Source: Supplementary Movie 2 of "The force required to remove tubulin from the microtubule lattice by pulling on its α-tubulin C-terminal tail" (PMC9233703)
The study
The authors attach handles to the C-terminal tail of α-tubulin and apply force to single tubulin subunits in microtubules, with an optical tweezer or with motor proteins, to study how tubulin responds. This is a purified in vitro system (bovine brain tubulin, truncated rat kinesin-1); there are no cells.

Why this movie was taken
It belongs to the motor-pulling assay. Some tubulins in a surface-bound microtubule (apparently a GDP-microtubule with GMPCPP caps) carry a 3.8 kb DNA linker. Biotinylated kinesin-1 is joined to the free DNA end through neutravidin, which leaves up to three sites for motors. ATP is present. Green is SYTOX Green, an intercalating dye that stains the DNA; microtubules and motors are not shown in this channel. TIRF microscopy, single panel, 28 °C, one frame every 0.5 s; printed clock 00:00 to 01:07 (min:s). Scale bar 1 µm. The exact kinesin concentration is not stated for this movie.

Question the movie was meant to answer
How do the shape, position and brightness of the DNA signal behave over time when motors can act on the linker?

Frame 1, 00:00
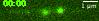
The system is a small tug-of-war built on one microtubule. Some α-tubulins in the lattice carry a 3.8 kb DNA on their C-terminal tail, and the free DNA end can hold up to three kinesin-1 motors through neutravidin. Kinesin-1 steps about 8 nm per ATP toward the plus end and, in other single-molecule work, stalls at around 5–7 pN. A motor that binds the lattice should therefore draw the slack DNA out along the microtubule, up to a contour length of about 1.3 µm (somewhat more with intercalated dye), and then pull on the tubulin, which its neighbours hold in place. The motor may then stall, or let go so that the DNA recoils; alternatively the linkage may break or the tubulin may come out of the lattice, and the DNA would travel with the motor.

At the start, SYTOX Green shows two compact DNA signals about 1 µm apart, each roughly half a micrometre wide. That fits relaxed coils, which thermal motion keeps far shorter than their contour length, so neither DNA is clearly stretched. They are probably two separate molecules, since no continuous strand joins them. A faint streak beyond the dimmer one may be weakly stained or moving DNA, or background. One frame cannot show whether motors are engaged.

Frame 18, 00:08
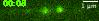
Both DNA molecules stay relaxed and tethered over these eight seconds. They remain compact and about 1 µm apart, and neither draws out into a line or moves off along the microtubule. The dimmer DNA looks more diffuse, and its shape and brightness vary from moment to moment without a lasting direction. This is what thermal motion of a coil held at one end would produce, including changes in its height above the glass, although noise contributes too.

The wait is informative because kinesin-1 with ample ATP typically walks at several hundred nanometres per second in other assays, so a sustained run should take up the slack within a few seconds. Probably no motor on either linker has made a long run yet: the motors may be absent, unbound, inactive or detaching after short runs, and the SYTOX Green signal cannot separate these. The faint streak flickers without travelling, so it gives no support for moving DNA.

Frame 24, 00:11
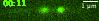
Both DNA molecules are still slack coils held near their attachment points, with no sustained motor pull visible. The dimmer DNA shifts sideways by roughly 0.1 µm at about 00:10, then returns within half a second to a second. That is what a coil wandering about a fixed tether would do, and a kinesin walking along the lattice would not explain it, assuming the microtubule runs along the line joining the two DNAs.

By 00:11 the dimmer DNA is slightly longer on the side away from its neighbour, and the two centres are about 0.1 µm further apart. These changes are close to the frame-to-frame flicker and far below the 1.3 µm contour length. They could be the start of a motor taking up slack, but thermal reshaping explains them equally well. Only continued lengthening in one direction would favour a motor. The brighter DNA stays compact, and neither signal is lost, so both linkages appear to hold.

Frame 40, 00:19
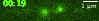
Both DNA molecules stay coiled and tethered for another eight seconds, so no motor has visibly drawn out a linker. The lengthening of the dimmer DNA noted at 00:11 did not continue, which weakens the idea that a motor was taking up slack. Their spacing is still about 1 µm.

The two DNAs also jitter across the line joining them, but without a lasting drift. Their sideways offset averages about 0.1 µm, much as at the start, and the nearly 0.2 µm seen at 00:19 is a single half-second excursion, mostly of the formerly dimmer DNA. A coil this size held at one end should relax in well under a second, so each frame samples a nearly independent shape and an occasional excursion of this size is expected. Neither a walking motor nor a swivelling microtubule is needed to explain it.

The brighter DNA has lost roughly a tenth of its signal, and its peak is now close to its neighbour's, without stretching. Bleaching, dye loss or lifting from the surface could each do this.

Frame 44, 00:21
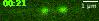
One of the two DNAs may be starting to take up slack, but this rests on a single frame. Until just before the current frame it stays a compact coil. Then, within half a second, its SYTOX Green signal broadens away from its neighbour: the far edge advances by roughly 0.2–0.3 µm and the centre by nearly 0.2 µm, while the near side moves less. The other DNA keeps its place, so the whole microtubule did not slide.

A kinesin walking off with the free end would lengthen the DNA this way, and about 0.5 µm/s is plausible for the motor. The shift exceeds most of the wobble along the microtubule seen earlier, yet a free coil this size could still swing that far thermally. Persistent or growing extension would favour the motor.

Both linkages still appear to hold.

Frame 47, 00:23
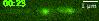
A kinesin is now very probably walking away with the free end of one DNA and taking up its slack, so the broadening at 00:21 looks like the start of a run. The linker lengthens step by step over 1.5 s: its far edge advances by about 0.4–0.5 µm, roughly 0.3 µm/s, while its near end holds, presumably close to the tethered tubulin. Thermal wandering poorly explains growth in one lasting direction, and the neighbouring DNA stays compact and in place, which argues against microtubule sliding or flow.

The signal now spans about 1.2 µm including optical blur, so the DNA is probably still short of its contour length. At such extension DNA typically resists with well under 1 pN, too little to stall kinesin or seriously test the tubulin. As it spreads, SYTOX Green dims, but stays stronger toward the leading end. Slack may be gathered near the motor, or a second DNA may remain behind. No break or tubulin release is visible.

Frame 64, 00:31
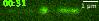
The kinesin has now pulled the DNA nearly taut and then stopped, so the microtubule lattice and the motor are probably holding each other in a standoff. The run first continues: by 00:24 the far end of the linker has advanced about another 0.25–0.3 µm. From then to 00:31 it stays put to within about 0.1 µm, while the near end also holds.

The signal spans about 1.4 µm including optical blur, close to the DNA's 1.3 µm contour length. DNA stiffens steeply there, so tension probably rises into the piconewton range and stalls the motor or motors, though blur and dye-induced lengthening prevent a force reading. A motor that happened to stick at this distance would look the same.

SYTOX Green is now spread more evenly along a narrow line, which favours one DNA with its slack pulled out over a second left behind. With no recoil or departure, the tubulin, linker and motor attachment appear to hold for about seven seconds. The neighbouring DNA stays coiled.

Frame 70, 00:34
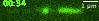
The pull on the first DNA has probably stepped up. Until about 00:32 the linker holds as before, about 1.3 µm long at half brightness with both ends fixed to within roughly 0.1 µm. Then, between 00:33 and 00:34, SYTOX Green brightens along its whole length to nearly twice the 00:31 level. The motor end gains only about 0.1 µm, the tubulin end does not move and the neighbouring coil keeps its usual brightness.

A DNA near its contour length gains force steeply from a small extra pull. In tweezers work, tension makes intercalating dyes, SYTOX Green among them, leave DNA more slowly, so dye coverage rises exponentially with force (PMC4557362). The linker is therefore probably reporting higher tension as brightness. Another motor on the neutravidin joining the pull would explain a sudden step, but motors are not visible, and a move closer to the glass would also brighten the DNA.

The hold has lasted about ten seconds. In a similar DNA-tether assay, single kinesin-1 stalled for 3–5 s on average (PMC13384492), so this is long for one motor but not impossible.

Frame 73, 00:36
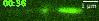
The extra pull on the first DNA persists: SYTOX Green keeps rising to a little over twice its 00:31 level by 00:35–00:36, then begins to level off, so the change at 00:34 was the rising edge of a lasting step rather than a flicker. The linker is now about 1.4 µm long at half brightness, both ends still fixed to within roughly 0.1 µm. More than doubling the dye signal with so little added length fits a DNA near its limit, where force climbs steeply and holds more dye in place. The tethered tubulin and the motor attachment have now resisted each other for about twelve seconds, probably under higher tension than at the start.

The neighbouring DNA dips by about a quarter at 00:36 and looks diffuse, in the same place. It was at its usual level half a second earlier and neither lengthens nor travels, so a kinesin run does not explain the dip. A coil that swings higher above the glass, where the TIRF field is weaker, would do this, although dye loss cannot be excluded from one frame. A general loss of focus is unlikely, since the taut DNA stays bright.

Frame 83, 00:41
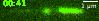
The first DNA is still held, but its motor end is no longer quite still. Between 00:36 and 00:41 it creeps forward by about 0.15–0.2 µm while the tubulin end stays put, so the linker reaches about 1.5–1.6 µm, and SYTOX Green rises by roughly another fifth. Each intercalated dye lengthens DNA by about 0.34 nm (PMC4557362), so rising tension, more dye and a longer linker belong together: the motor probably steps forward as the DNA gives. There is no recoil and no sign of tubulin release about 17 seconds after the run stopped.

The neighbouring DNA regains its brightness, dipping once more at about 00:37, and is a compact coil again by 00:38, as a coil swinging in height would be. At about 00:39 its centre lies roughly 0.1 µm farther from the taut DNA, within its usual wobble. It then moves steadily toward that DNA, by about 0.2 µm over the next two seconds. A second kinesin is probably engaging. A motor on a slack tether can first land on either side of the anchor, with a spread of about 0.15 µm in a similar assay (PMC13384492), so this one may have started slightly behind it.

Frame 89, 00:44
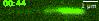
A second kinesin has very probably engaged the neighbouring DNA and is drawing it out along the same microtubule, continuing the forward shift seen up to 00:41. From about 00:41 to 00:42 the coil broadens toward the taut DNA and closes the roughly 0.5 µm gap within about a second, a plausible kinesin speed. It then remains an even strand about 1 µm long up to the first DNA's anchor, while its far side stays within about 0.1 µm, so the tubulin tether appears to hold. Any extension beyond that point is hidden by the brighter DNA.

Both linkers lengthen in the same direction, as expected if motors follow one lattice polarity, making this the likely plus-end direction.

The first DNA brightens again from 00:42, by something like 15–20%, and its motor end gains another 0.1 µm or so. It is now about 1.6–1.7 µm long, roughly 0.3 µm more than at 00:31 and longer than bare DNA of 3.8 kb, as continued dye intercalation under rising tension would allow. Part of the brightening may be the second DNA overlapping it. Its anchor has held for about 20 seconds.

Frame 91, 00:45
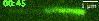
The two DNAs now form one nearly continuous line about 2.7 µm long including blur. This fits two linkers pulled the same way and laid end to end, since one 3.8 kb DNA could not span it. The second linker's strand keeps its tethered side within about 0.1 µm and nearly the same brightness, so nothing shows that it has been drawn out further, although its motor end cannot be separated from the first DNA.

At 00:45 SYTOX Green weakens along most of the first DNA and is now strongest over the last 0.6–0.7 µm, at its motor end. The first linker's total signal also falls by at least 15%, as it should if tension has dropped and dye is leaving. If that DNA had lost its anchor, through a broken linkage or a tubulin leaving the lattice, it would recoil toward its motor like this. Uneven dye signal or a swing in height could look the same, and one frame cannot decide. The motor end has advanced by 0.1 µm at most. A freed motor might walk on with compact DNA; an evenly bright taut line would instead mean that the anchor held.

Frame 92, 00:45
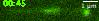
The first DNA has very probably lost its anchor, ending a standoff of about 21 seconds. In half a second, SYTOX Green vanishes from most of its length and reappears as a compact spot about 0.5 µm wide, at or slightly beyond the former motor end. Had the motors let go, the DNA would have snapped back toward its tubulin; the opposite recoil means the tethered side gave way while the motor end stayed attached. So the brightening at that end in the last note was probably an early sign of release.

The total signal also drops to about a third, close to that of a slack coil. In another recording of this assay, a linker that recoils to its anchor dims just as fast. The extra brightness therefore depended on the DNA being stretched, most simply as dye held by tension.

What failed is hidden: the tubulin may have been pulled from the lattice, the linkage may have broken, or the DNA may have snapped, perhaps after light damage.

The second DNA, now clear of the first, is a dim strand about 1 µm long that ends close to the first DNA's old anchor, with a dark gap of about 1.5 µm beyond. It matches the strand visible since 00:43, so its motor shows no sign of having let go.

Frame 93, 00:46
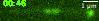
The motors are now very probably carrying the released DNA along the microtubule as cargo. The compact spot advances by nearly 0.3 µm, with its leading and trailing edges moving together, so it is travelling rather than still recoiling. If this is one 0.5 s frame step, the speed is about 0.5–0.6 µm/s, plausible for lightly loaded kinesin-1 and in the same direction as the first run. A DNA coil of this size free in solution would typically diffuse farther and blur. The restart suggests that tension, rather than a stuck or inactive motor, had stopped it. Whether a tubulin rides on the trailing end is not visible, so lattice extraction and a broken linkage both remain possible.

The second DNA stays dim and about 1 µm long near its anchor. A freed linker should coil up well within half a second, so a motor probably still holds it partly extended. Its total signal is close to that of a slack coil, unlike the bright taut DNA before it, so its tension is probably low.

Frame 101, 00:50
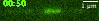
The motors carry the released DNA onward and out of view. The compact spot advances another 0.3 µm or so in the first half second, about 0.6 µm/s and matching the previous step. At 00:47 only its trailing part is left at the edge of the field, on the same line, and in the next frame it is gone. The DNA was therefore still on its track as it crossed the edge. Steady steps in one direction strengthen the cargo reading but do not show whether a tubulin rides along.

The second DNA stays extended at about 1.1–1.2 µm including blur, both ends within roughly 0.1 µm for four seconds. A slack linker would coil up, so its motor very probably still holds it against the tubulin tether. It is shorter than the first DNA was, and its total SYTOX Green signal is only slightly above that of a slack coil, with none of the two- to threefold brightening that came with a taut linker. Tension is therefore probably low, and a stuck or obstructed motor is at least as plausible as a stalled one.

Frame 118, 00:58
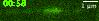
The second DNA remains held at both ends, so its tubulin tether and probably its motor have now kept it extended for about 15 seconds. From 00:50 to 00:58 it spans about 1.1–1.3 µm including blur, with no lasting advance, recoil or departure.

The middle looks slightly looser than the leading end, spreading a little farther to the side and changing shape from frame to frame. A strand pinned at both ends with some slack would fluctuate like this, although noise and changing height above the glass contribute. Measured at half brightness, the DNA is about 1.0–1.1 µm long, roughly 80% of its contour length, where DNA typically resists with about half a piconewton. SYTOX Green agrees: its total stays within about a quarter of the slack coil's, whereas the first linker more than doubled when pulled hard.

That is far below kinesin-1's stall force, so a stuck, inactive or obstructed motor, or DNA adhering to the glass, now seems likelier than a true stall. The tethered tubulin is therefore probably under little load, so its staying put says little about lattice strength.

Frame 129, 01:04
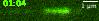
The second DNA's motor end has resumed walking after roughly 20 seconds of being held, and very probably pulls the linker to full extension. Until 01:03 the DNA stays about 1.0–1.1 µm long at half brightness. Its leading end then advances by about 0.25–0.3 µm in each of the last two half-second frames, some 0.6 µm in all, in the direction of the earlier runs and at ordinary kinesin speed. The tethered side stays within about 0.1 µm, so the anchor appears to hold.

A permanently stuck motor or glued DNA, which I favoured at 00:58, now looks less likely; a temporary obstacle may have cleared, or another motor on the neutravidin may have engaged.

The DNA now spans about 1.7 µm, well past its bare contour length, and its total SYTOX Green signal roughly doubles as it does so, most strongly toward the motor end. The first DNA brightened in the same way and lost the extra signal as soon as it came loose. The brightening therefore probably reports a sharp rise in tension that retains more dye, although DNA drawn closer to the glass could add to it.

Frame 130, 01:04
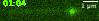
The second DNA has very probably lost its anchor too, within about half a second of being drawn taut. SYTOX Green disappears along the stretched linker, including its tethered side, and gathers into one compact spot about 0.5 µm wide just beyond the former motor end. As with the first DNA, recoil toward the motor means that the tubulin side gave way while the motor attachment held.

The spot's front lies about 0.4 µm ahead of the old leading end; part of this may be the coil's own width, but the motor has probably walked on as the load fell. The second anchor failed soon after the linker tightened, whereas the first lasted about 21 seconds. Such variation is expected of thermally activated rupture, and the forces may have differed.

No stained remnant is visible at the anchor, making a break midway along the DNA unlikely. Tubulin extraction, linkage failure or a cut close to the anchor all remain possible. Onward travel would confirm transport.

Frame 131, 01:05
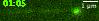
The motors are now probably carrying the second released DNA along the microtubule, as they did the first. Between the two frames the compact SYTOX Green spot advances by about 0.25–0.3 µm, in the same direction as the earlier runs. If this is one 0.5 s step, the speed is roughly 0.5–0.6 µm/s, close to that of the first freed DNA and plausible for kinesin-1 under little load.

The trailing edge moves somewhat more than the leading edge, so a little late recoil or reshaping of the coil may add to the shift. Free diffusion could also move a coil this far in one step, but the matching direction and speed favour transport.

No clear stained DNA remains along the former linker, which still argues against a break midway. Whether a tubulin trails behind is not visible, so lattice extraction and linkage failure stay equally open.

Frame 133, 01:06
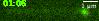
The motors keep carrying the second released DNA along the microtubule, and this is now very probable rather than tentative. The compact SYTOX Green spot advances by about 0.25 µm and then about 0.3 µm in two successive half-second steps, roughly 0.55 µm/s, on the same line and in the same direction as the first freed DNA. Its trailing edge follows, and its width returns to about half a micrometre after one broader, dimmer frame, so late recoil no longer explains the movement. A free coil of this size would typically wander a micrometre or more per step in any direction, so even, one-way steps favour kinesin walking under light load.

With both DNAs moving at similar speed after release, the earlier pauses look specific to the tethered state, through tension or a local obstacle. No distinct DNA remains at the old anchor. SYTOX Green cannot show whether a tubulin trails on the DNA, so extraction from the lattice and linkage failure both remain possible.

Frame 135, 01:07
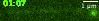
The motors keep walking the second released DNA along the microtubule toward the edge of the field. The compact SYTOX Green spot makes two more half-second steps of about 0.3 µm each, roughly 0.6 µm/s, in the same direction. Since transport began, it has covered about 1.4 µm at a nearly constant rate, as expected of lightly loaded kinesin-1. It now lies roughly 3 µm from its old anchor, more than twice the linker's contour length, so it cannot still be tethered there. A run this long is within reach of a single kinesin-1 in other assays, so it does not show how many motors are pulling.

The spot looks dimmer and smaller at 01:07, probably because the coil changed height or shape, though some dye loss is possible. With no visible DNA remaining at the anchor and no tubulin label, the frames show that the tubulin-side hold failed under pulling, but not whether tubulin left the lattice or the linkage broke.

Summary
Two α-tubulins in one microtubule appear to carry DNA linkers whose free ends can hold up to three kinesin-1 motors. For about 20 s both DNAs stayed as slack coils about 1 µm apart, moving only as thermal wandering would explain. From 00:21 to 00:24 a kinesin very probably drew out the first linker to about 1.3–1.4 µm, near its 1.3 µm contour length, where it stopped. Between 00:33 and 00:36 the held DNA more than doubled in SYTOX Green brightness with little change in length. It brightened further to 00:44 while its motor end crept forward, reaching 1.6–1.7 µm. At 00:45, after about 21 s, the DNA collapsed toward the motor end, so the tubulin side gave way. The compact DNA dimmed to roughly the level of a slack coil and travelled out of view at about 0.6 µm/s.

The second linker was drawn out in the same direction from about 00:40–00:42, then held partly extended at about 1.0–1.1 µm for some 20 s without brightening much. From 01:03 it lengthened to about 1.7 µm and doubled in brightness, was released within about half a second of reaching that length, and was carried along at 0.5–0.6 µm/s through 01:07.

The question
The movie answers clearly how the DNA signal behaves: compact and stationary (00:00), lengthening in one direction from a fixed end (00:23), a dim held line (00:31), a stepwise rise in brightness at nearly constant length (00:33–00:36) with a further rise from 00:42, sudden collapse to the leading end (00:45, 01:04), then steady travel as a spot (00:46, 01:05–01:07). Brightness is tied to stretching: it appears only near or beyond the contour length and is lost within one frame of release. Overlap of the two DNAs explains part of the rise at 00:42–00:44.

It answers only partly what this means for tubulin. The tubulin-side hold failed twice, but without a tubulin label, extraction, linkage failure and a DNA cut near the anchor remain open. Motors and force are inferred.

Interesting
1. SYTOX Green seems to act as a tension gauge. Dye coverage rises exponentially with DNA tension in tweezers work (PMC4557362), and here both linkers brightened when drawn taut and dimmed on release, as does a linker in another recording of this assay. I am fairly sure of the link to stretching. The sudden step at 00:33–00:36 might mark an extra motor joining, which is a guess. Labelled motors, and a brightness–force calibration in the same buffer, would test it.

2. The first anchor held for about 21 s, roughly half of it in the bright state, and the second for under a second once taut; the first failed about 3 s after the second DNA reached it. Different motor numbers or lattice strength, chance, or disturbance by the arriving motor could explain this. The difference is clear, its cause unknown with two events. Many isolated and paired linkers with counted motors would help.

3. The second linker's leading end waited until 01:03 close to the first DNA's former anchor (compare 00:00 and 00:58), at low tension judged by its brightness. A missing tubulin or leftover linker there might block a motor. This is a guess, and single kinesins did not pause preferentially at engineered lattice defects, though they detached more often (PMC5347089). Labelling tubulin and motors, and mapping pauses against release sites, would test it.

